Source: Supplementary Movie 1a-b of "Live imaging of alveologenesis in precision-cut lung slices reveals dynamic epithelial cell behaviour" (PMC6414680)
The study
The authors cut 300 µm slices from agarose-inflated lungs of C57BL/6 mice, keep them alive in serum-free medium at 37 °C and 5% CO2, and film them to follow how alveoli form after birth.

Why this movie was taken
It belongs to setting up the method, as a time-lapse much longer than the usual 8–19 h. No inhibitor is mentioned for it. Mouse age is not stated for this movie; many of the paper's films use postnatal day 3–4. The left panel (A) is brightfield; the right panel (B) is EpCAM-FITC (green), an antibody labelling the surface of epithelial cells. The panels appear to show the same field. Letters 'a' mark alveolar airspaces. Widefield microscope, 40x objective; the green panel looks like raw, hazy widefield, but whether it was deconvolved is not stated. One image every 60 min for 64 h, printed clock 00:00:00 to 64:00:00, played at 12 fps. Scale bar 50 µm.

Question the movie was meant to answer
What do the slice and its EpCAM-labelled cells look like over the course of a 64 h time-lapse?

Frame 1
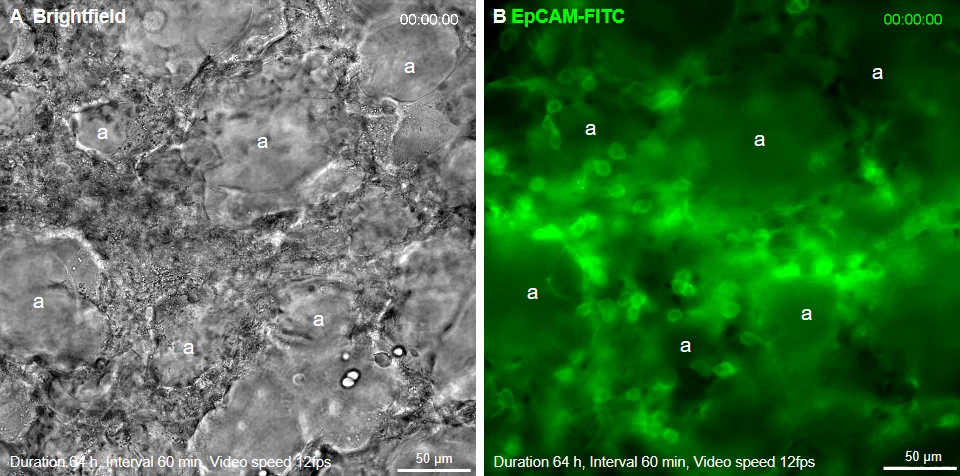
This is a living slice of mouse lung, in which airspaces (a) are separated by walls of epithelium, capillaries, fibroblasts and matrix. If the lung is at the early postnatal age used in many of the study's films, it is entering alveologenesis, when simple saccules become many small alveoli and the gas-exchange surface grows. Secondary septa rising from the walls are the usual explanation; another live-slice study argues instead for epithelium ballooning outward through mesenchymal rings (PMC11949025). In mouse lung, flat type 1 cells cover most of the surface, while compact type 2 cells make surfactant and act as progenitors. EpCAM, an epithelial adhesion protein, is typically stronger on type 2 than type 1 cells (PMC5545863).

At the start the architecture is intact: rounded airspaces, the central one roughly 110 µm across and presumably still holding agarose, sit between thick, granular, cell-rich walls. EpCAM outlines many compact cells about 10 µm wide as rings, as expected for antibody bound at the surface. They lie singly or in small clusters in the walls and along airspace edges, and are probably type 2 cells, though shape alone cannot prove it. Brighter patches may be epithelial clusters blurred by out-of-focus light from the thick slice. Unlabelled wall areas probably include mesenchyme and vessels.

The 64 h will test whether this epithelium persists, moves or reshapes its airspaces outside the body; later signal may also reflect antibody loss or uptake.

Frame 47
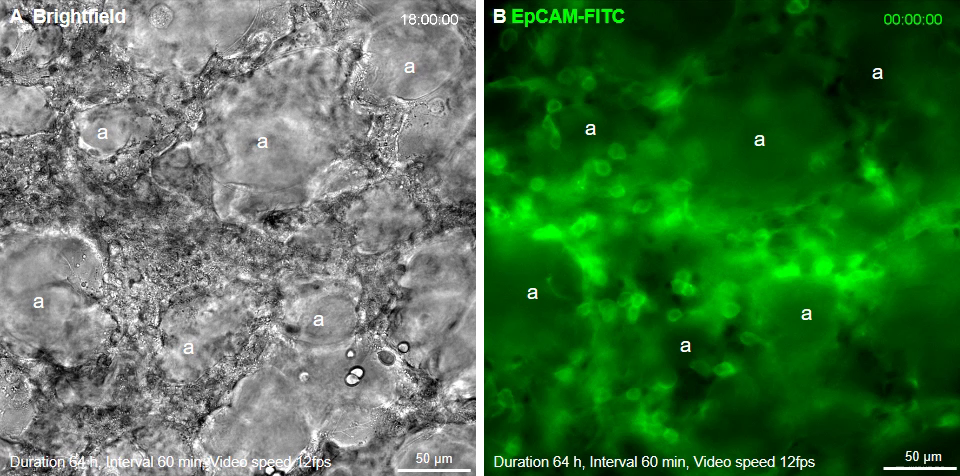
The lung tissue keeps its overall architecture through 18 h in culture while its walls remodel locally. The labelled airspaces stay open in the same arrangement, with only a few micrometres of overall shift, so the matrix scaffold, and probably the agarose filling, still holds them in shape.

Within the walls, the granular texture keeps rearranging between hours, as expected if cells are moving and changing shape, though brightfield cannot say which types. The small airspace at upper left gains a clearer, more oval outline as granular material beside its lumen thins, and the pocket between it and the large central airspace becomes sharply bordered. Much of this appears in the first 5–9 h. Cells may be spreading or withdrawing along the edges, but slice settling or a focus shift could look similar. No new septum is convincingly dividing an airspace.

The EpCAM sequence is still at 0 h, so it says nothing yet about epithelial movement or label persistence.

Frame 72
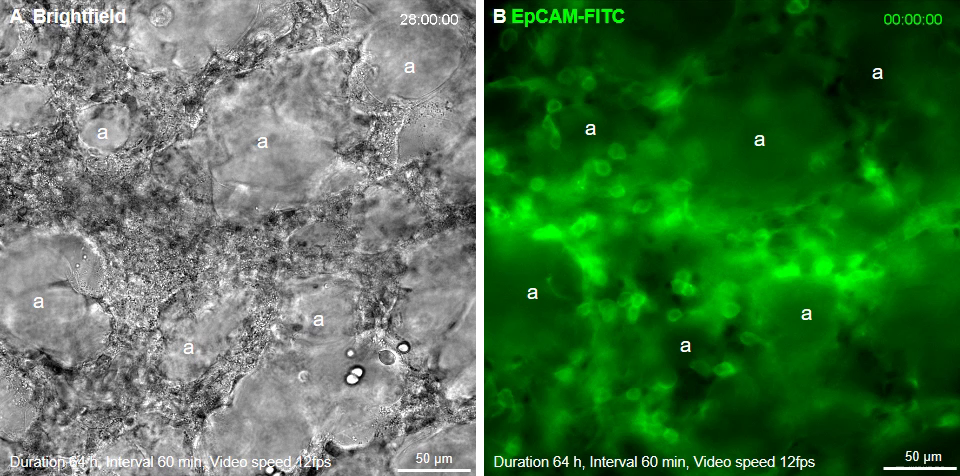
The walls stay busy for most of this interval, then begin to change character at its end. Up to about 26 h their fine pattern keeps being replaced from hour to hour at the same pace as in the first day, as expected of living cells that shift and change shape inside a scaffold that holds. Between 26 and 28 h this replacement becomes more abrupt. Dark, rounded patches in the walls, perhaps dense cells or red cells left in capillaries, start to lose contrast, and a fine beaded grain spreads through the wall beside the left airspace and between the two lower airspaces.

The refractile droplets in the nearby airspace look the same through this change, so focus alone does not explain it. Cells may be swelling, blebbing or breaking into granules under culture stress, though brightfield cannot identify which.

The small airspace at upper left looks oval, about 50 µm long, or rounder, about 35 µm across, from one hour to the next, depending on whether its outer or its inner curved edge is clearer. This is more likely shifting tissue over the lumen than lasting closure, and no septum is seen growing across it. EpCAM remains at 0 h, so the cells involved cannot be identified.

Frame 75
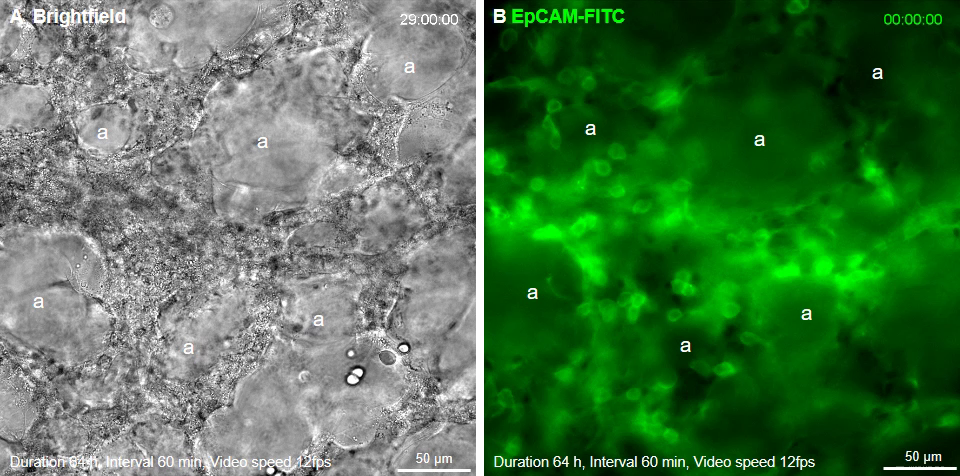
The lung walls are in the middle of a fast, tissue-wide change: their dark patches fade sharply in this single hour, and the cells' varied texture gives way to a more uniform bed of small bright beads. The area of dark wall falls by more than half. The large airspaces keep their outlines, and no septum or directed cell movement is seen.

A small focus shift could alter texture everywhere at once, but the droplets in two separate airspaces keep the same outlines while the walls between them change, so focus is unlikely to be the main cause. A change in the cells fits better. Cells that swell, bleb and lose their contents become paler and more granular, and red cells that lyse lose their dark pigment, so this may be the start of widespread cell injury. That is a guess, since nothing in this film reports membrane integrity.

The curved inner edge of the small upper-left airspace is clearly visible, with granular tissue still beside it. EpCAM is still at 0 h.

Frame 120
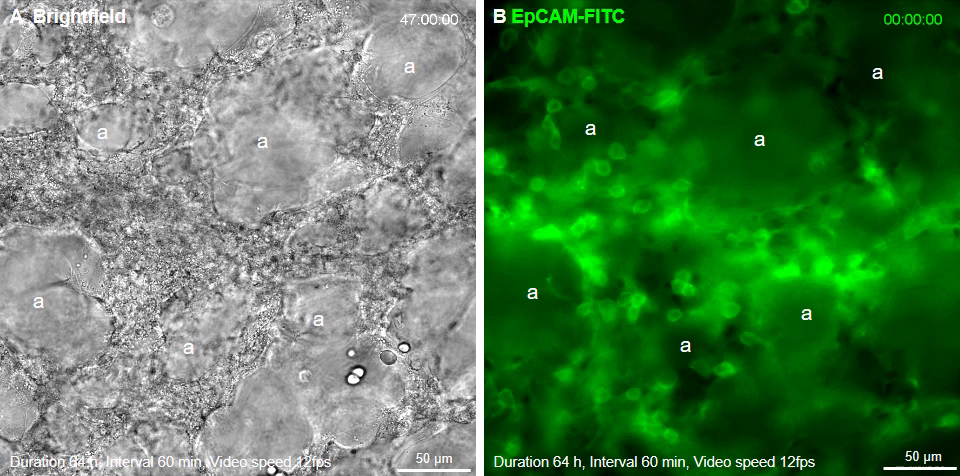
The lung walls stop moving. Until about 28 h their fine pattern was largely replaced within hours; after the abrupt change at 27 to 30 h it settles, and from about 31 h to 47 h the same beads and edges stay in the same places hour after hour. The remaining dark patches have gone by 30 to 31 h, including a compact dark body at the edge of the lower-right airspace and the dark patch below the central one.

Tissue settling into a steady focus would not by itself stop cells rearranging. The arrest therefore suggests that most cells in view have lost motility, and together with the paling and beading of the walls it makes widespread cell death around 28 to 31 h the likeliest reading. Profound loss of energy or metabolism in cells not yet dead is an alternative. The film has no viability marker, so this remains an inference, and why it happens then is unknown.

The scaffold survives the arrest: the central airspace keeps its outline, and the fine lines crossing its lower part neither thicken nor advance, so they are not a growing septum. The small upper-left airspace looks broad and oval again, its inner curved edge still in place. EpCAM is still at 0 h.

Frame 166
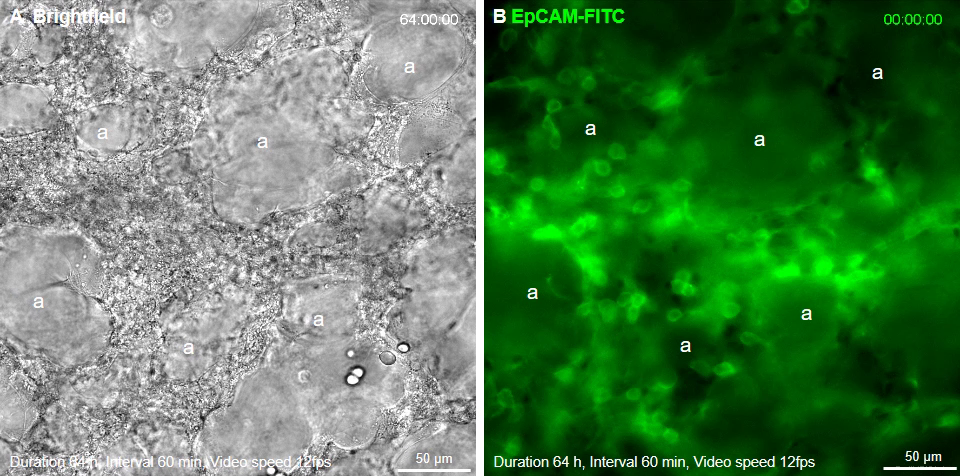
The lung slice remains arrested to the end of the 64 h brightfield series: its scaffold persists, and the beads and edges in the walls keep their places from hour to hour, with no cell migrating or dividing. The labelled airspaces keep their outlines and positions from 47 h, the small upper-left airspace stays broad and oval, and no septum rises or divides a lumen. Darker patches over the walls come and go, so they are probably out-of-focus material drifting past, not tissue contraction.

A few short, needle-like structures at the lower rim of the central airspace have been there since about 24 to 28 h and neither grow nor move now. They could be crystals, exposed fibres or debris; active cell processes are unlikely given their stiff, fixed form.

Matrix and agarose can preserve this architecture after cells have become inactive or died, and the long stillness, after a first day of constant movement, makes that likely here. Structural survival therefore does not show continued alveologenesis. EpCAM remains at 0 h, leaving epithelial persistence untested.

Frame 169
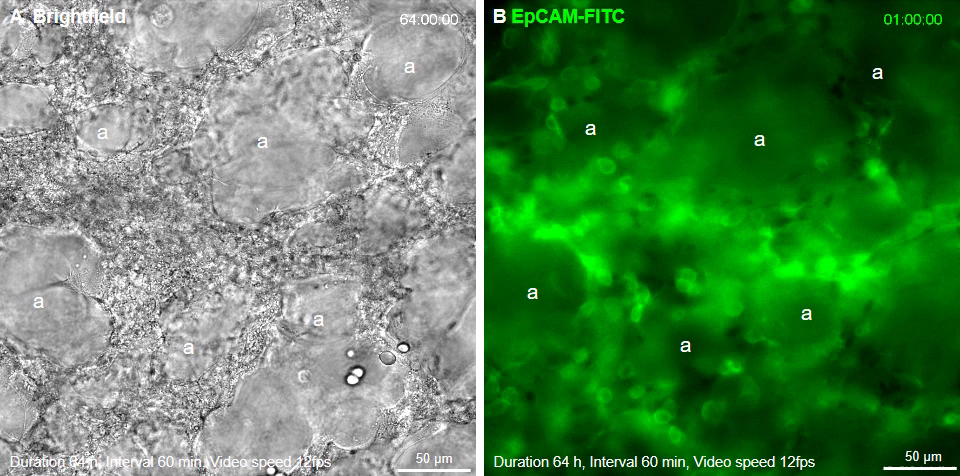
The epithelium keeps its layout through the first hour of the EpCAM series, now running from the start while the brightfield stays at 64 h. The whole tissue slides about 3 µm, the same small settling that the brightfield showed in its own first hour, which supports the two panels being the same field filmed together. The labelled airspaces and the brightest epithelial patches above the lower-right airspace persist.

Individual cells look different, however. Several rings in the wall between the central and lower airspaces blur or vanish, including the single cell below the central cluster, while new rings sharpen in the lower wall. Such exchange across the field in one hour, together with the slide, fits slice settling through focus better than cells dying or appearing. A faint curved edge also emerges along the lower-right airspace, possibly thin epithelial lining entering focus.

The small group left of the cluster looks more elongated and chain-like, and the cell beside the lower-right airspace, a ring with a short tail at 0 h, looks flatter and more irregular. Real shape change is possible, but one interval cannot separate it from viewing a different plane. Label brightness gives no clear sign of antibody loss.

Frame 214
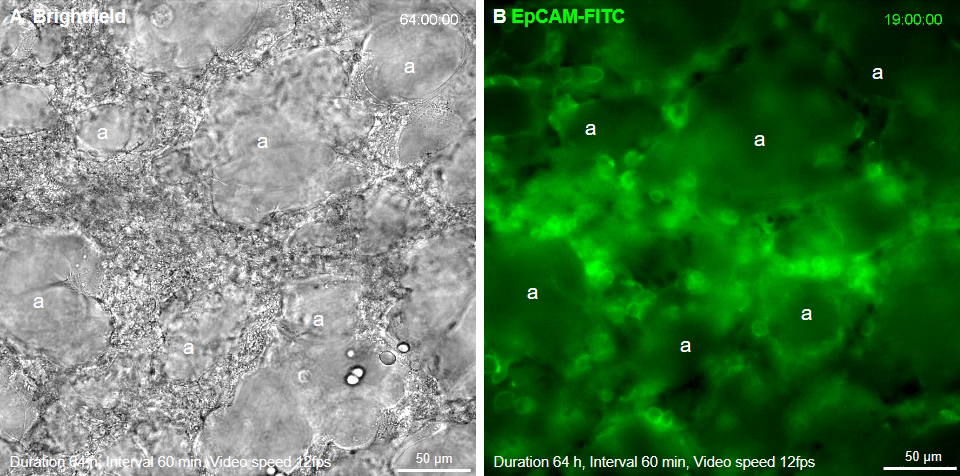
The epithelium is active through the first 19 h: EpCAM stays on cell outlines, and labelled cells change shape while the airspaces they line hold. One cell at the lower-left edge of the lower-right airspace can be followed. Irregular at 1 to 5 h, it becomes a clear ring with a tail by 7 h; the tail shortens and is gone by 19 h, when the cell is round, about 10 to 12 µm wide and some 7 µm from its 1 h position. It has probably withdrawn its process and rounded up, since the ring stays sharp while the tail goes, though a change of level could contribute.

Beside the left airspace, an elongated patch separates by 10 to 14 h into touching rings and then draws into a compact knot. This looks like cells gathering; clustering of type 2 cells is known from other live lung slices (PMC11949025), but here cells moving into focus could give part of the effect.

Elsewhere, rings in the lower wall fade, while the bright band above the lower-right airspace resolves into a row of compact cells and more of that airspace's rim becomes outlined. Slow settling probably contributes. The row is probably not newly assembled, since its signal was already there. No division or septum growing across a lumen is evident, and the modest overall dimming leaves EpCAM clearly visible.

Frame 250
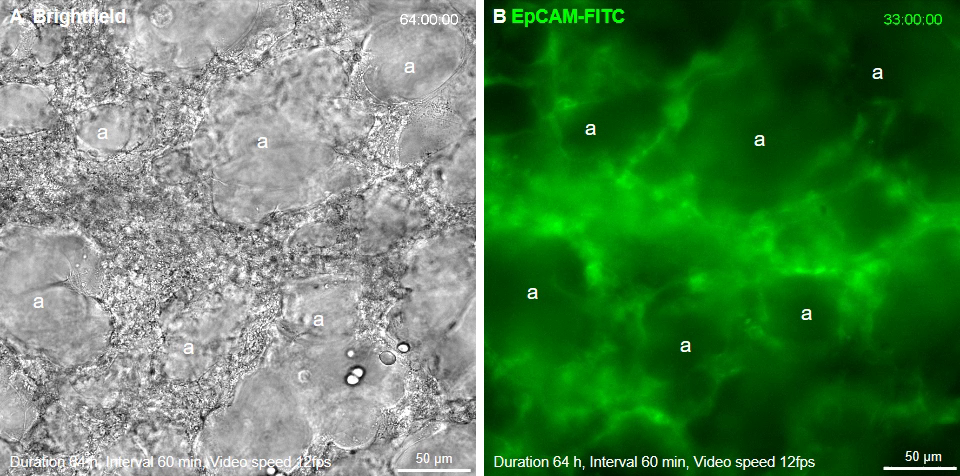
The epithelium passes through the same abrupt change at 28 to 30 h that the brightfield showed, and afterwards it is still. Until about 27 h labelled outlines keep changing: rings in the walls fade, and the row above the lower-right airspace thins into a line along its rim. A fine edge appears around the neighbouring lower airspace. These could be cells flattening, as when type 2 cells become type 1 cells, but no compact cell can be followed spreading into a lining, and a changing focal level could contribute.

Between 28 and 30 h, dark specks scattered through the walls vanish, fine detail is lost and haze rises across the field. From 31 h, fine detail keeps its place from hour to hour. Because brightfield walls pale and stop moving in the same hours while droplets there stay unchanged, the focal shift I would otherwise suspect is unlikely to be the whole cause. Cells losing membrane integrity would explain both: specks that exclude antibody would fill, and pigment in trapped red cells would disperse. This is a likely reading, not a demonstrated one.

The rounded cell I followed keeps its ring to 33 h, and one or two small bright dots join it from about 26 h. They could be shed blebs, cell fragments or internalised antibody. No septum crosses a lumen.

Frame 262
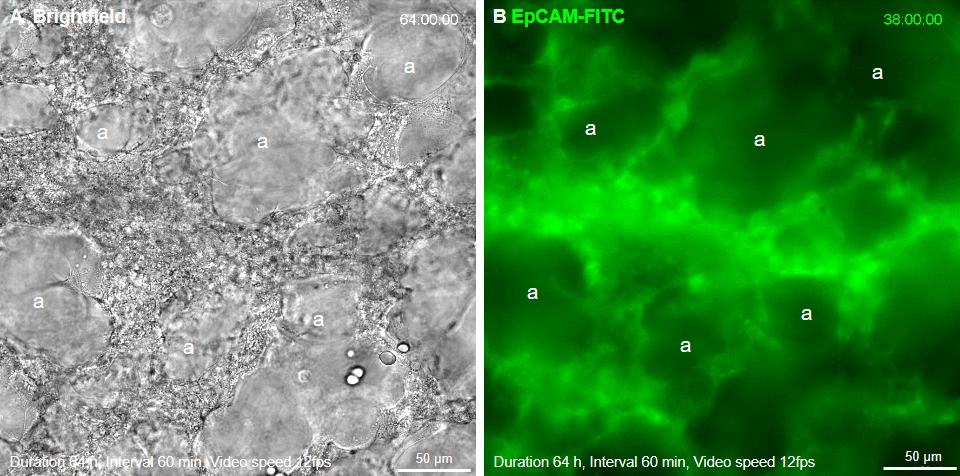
The epithelium stays arrested from 33 to 38 h, with no cell seen migrating, dividing or spreading and no septum crossing an airspace. The fine lining around the lower airspace, the compact bright spot on its upper rim and the wall between the upper-left and central airspaces all stay in place.

The signal rises by about 18% everywhere, in the thick wall below the central airspace, in thinner walls and over the airspaces alike, so the thick wall merely looks most changed because it started brightest. A proportional rise across the whole field is not what local EpCAM production by some cells would give. Drifting illumination, detection or display gain would do it, and so could a general increase in fluorescence throughout the slice with its haze spread over the airspaces; the film cannot separate these.

The rounded cell beside the lower-right airspace loses the clear centre of its ring by about 37 h, although the dot next to it persists. With the tissue otherwise still, this may be slow breakdown of a dead or dying cell, or haze filling the ring.

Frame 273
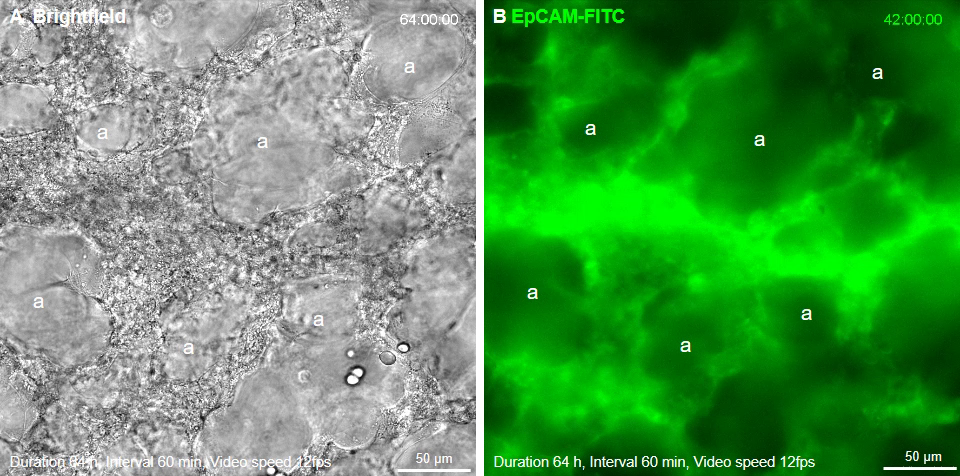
The epithelium stays in place and still from 38 to 42 h while its signal keeps rising, by another 16 to 20% over the whole field, until part of the thickest wall below the central airspace saturates and individual cells there can no longer be resolved. Saturation begins there because that wall was already brightest; the central airspace and thinner walls gain by nearly the same proportion, so the wall is not accumulating label faster than the rest.

The compact spot on the lower airspace's upper rim also brightens with its surroundings while staying about equally sharp. A focus shift is therefore a poor explanation. A general change in illumination, detector or display gain explains the proportional rise simply. Rising autofluorescence or nonspecific antibody trapping in injured tissue is possible too, with haze carrying it over the airspaces, but would have to keep this proportion almost everywhere. Brightness is thus no measure of epithelial growth, EpCAM production or health. No cell is seen migrating or dividing, and no septum crosses a lumen.

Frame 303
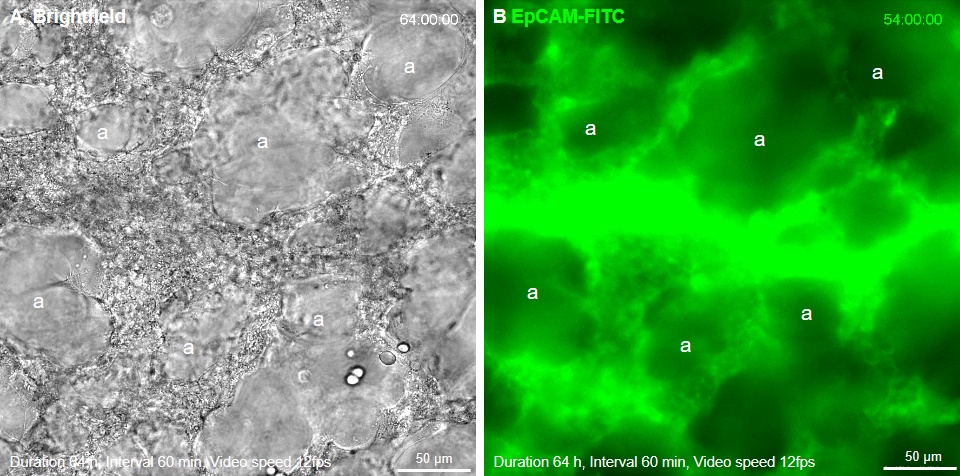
The arrested epithelial scaffold holds from 42 to 54 h while the field gains roughly another 17% in brightness, and the thickest wall saturates almost continuously from one side of the field to the other. The wall itself is probably not growing: the neighbouring airspaces keep their borders, and brightfield showed no wall thickening at 47 h or later. Tissue at its edges is simply crossing the display limit, which also hides any change inside.

The thinner walls and the airspaces brighten in the same proportion where they can be measured, so the spread of the saturated band does not show selective build-up in thick tissue. Gain drift and a general rise in fluorescence both remain possible, and neither can be separated here from added EpCAM labelling.

Around the lower airspace, the lining becomes more mottled and less continuous late in the interval, while the compact spot on its rim stays put. With no cell movement in view, slow fragmentation of dead cells or uneven label loss is a reasonable guess, though a slight focus change could do the same. No cell visibly migrates or divides, and no septum crosses a lumen.

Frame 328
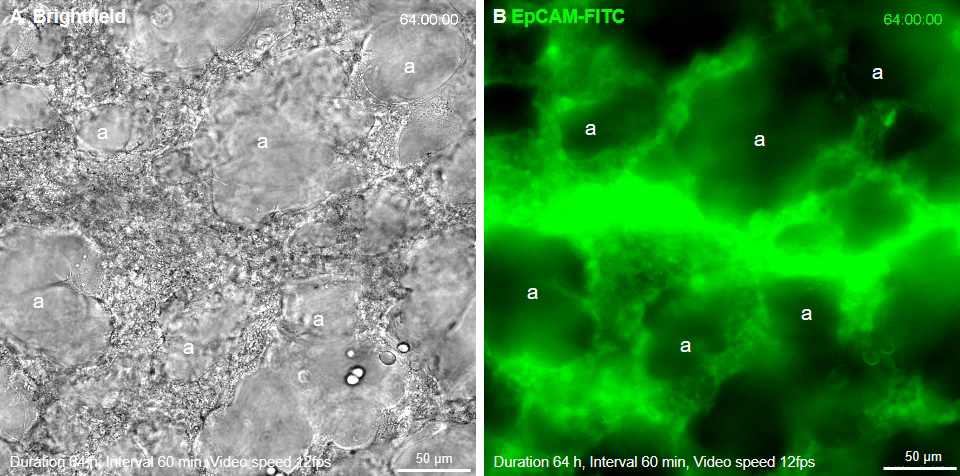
The epithelial scaffold reaches 64 h with its airspaces in place and its cells still. The signal peaks at about 56 h, slips slightly until 59 h and then falls faster and faster to 64 h. The saturated band narrows without any airspace border moving, which supports reading its spread as a display limit, not wall growth. Walls and airspaces darken by nearly the same absolute amount, while fine detail becomes a little more contrasted. Subtraction of an even background fits this better than bleaching, antibody loss or cells shedding EpCAM, which should take most from the brightest tissue.

Two small rings become clearer beyond the lower-right airspace. They coincide with the rims of two droplets that brightfield shows from the beginning, so they are probably antibody or scattered light at droplet surfaces and not new epithelial cells.

No cell visibly migrates or divides, and no septum crosses a lumen. The architecture and epithelial-associated label last 64 h, but this is no evidence of living cells or continuing alveologenesis.

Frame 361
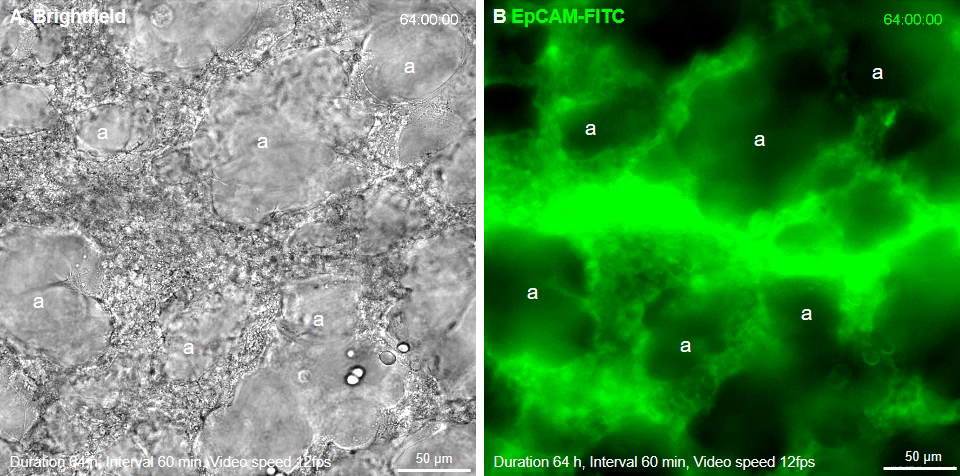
The lung slice shows no further change because both panels hold the same 64 h endpoint. No culture time passes here, so the unchanged airspaces, saturated wall and small rings at the droplets say nothing new about whether any cells are still alive.

Taken together, the series shows that tissue architecture and epithelial-associated label can persist for 64 h, but that cell behaviour does not. For about the first 27 h the walls rearrange continually and labelled cells round up and change shape. Over the next few hours, in both panels, the walls pale and become beaded, dark specks disappear and movement stops, and it does not resume. Widespread cell death is the likeliest reading, though a viability marker would be needed to prove it. Matrix and agarose probably preserve the airspaces afterwards, and later brightness changes affect the whole field. The first day is therefore the informative part for cell behaviour.

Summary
The alveolar wall combines epithelium with capillaries, fibroblasts and matrix. How such walls make alveoli is debated: septa growing inward, or epithelium ballooning outward through mesenchymal rings (PMC11949025). Here matrix and probably agarose hold the airspaces open. Over 64 h the labelled airspaces keep their arrangement, and no septum is seen dividing one.

Both panels show an active phase and then an arrest. In brightfield, the fine texture of the walls is continually replaced, at a steady pace, until about 26 h. Between 27 and 31 h the walls pale, become beaded and stop moving, and they stay still to 64 h. Droplets in the airspaces look unchanged meanwhile, so focus is not the main cause.

EpCAM first outlines compact cells, probably type 2. One tailed cell becomes a clear ring by 7 h and loses its tail by 19 h; a patch beside the left airspace draws into a compact knot. Wall rings fade and linings look thinner by 28 h. At 28–30 h dark specks vanish, fine detail is lost and haze rises; from 31 h the pattern is fixed. Signal then rises in proportion across the whole field until about 56 h, and falls evenly by 64 h.

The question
The movie answers this largely. Slice architecture and epithelial-associated label last 64 h: the airspaces match between brightfield at 0, 29 and 64 h, and EpCAM still borders them at 42 and 64 h. Appearance changes from distinct rings at 0 h, through fewer rings and more outlined rims at 19 h, to a diffuse, partly saturated and motionless pattern from 42 h. Visible cell rearrangement lasts little more than a day. The movie does not prove that the cells die, what kept its identity, or that alveoli formed. Focal drift, haze and the lack of a viability marker prevent that, so the first day is most informative about cells.

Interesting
First, movement stops throughout the tissue within about four hours, at 27–31 h, with paling walls in brightfield and vanishing dark specks in EpCAM. I am confident of the arrest and fairly confident that it is cell injury or death; phototoxicity, loss of medium or gas supply, and exhaustion are untested causes. A membrane-integrity dye and a caspase indicator in the same film, with an unilluminated sister slice, would separate these.

Second, the later signal rises by nearly the same percentage in walls and airspaces, then falls by nearly the same absolute amount. I am confident of this pattern, not its cause: drifting gain or background is simplest, but rising autofluorescence or trapped antibody with haze is possible. A fluorescent reference bead and unlabelled and isotype-control slices would distinguish them.

Third, the tailed cell beside the lower-right airspace rounds up by 19 h, keeps its ring to about 35 h, gains small bright dots from about 26 h and loses its clear centre by 37 h. It may have withdrawn a process and later died, with dots as blebs or internalised antibody; confidence is moderate for rounding and low for its fate. Rapid stacks with a membrane reporter, a death indicator and an endosomal marker would test this. Thinner linings by 33 h could reflect type 2 cells flattening, as lineage tracing shows in other slices (PMC11949025), but no cell is followed through it here.

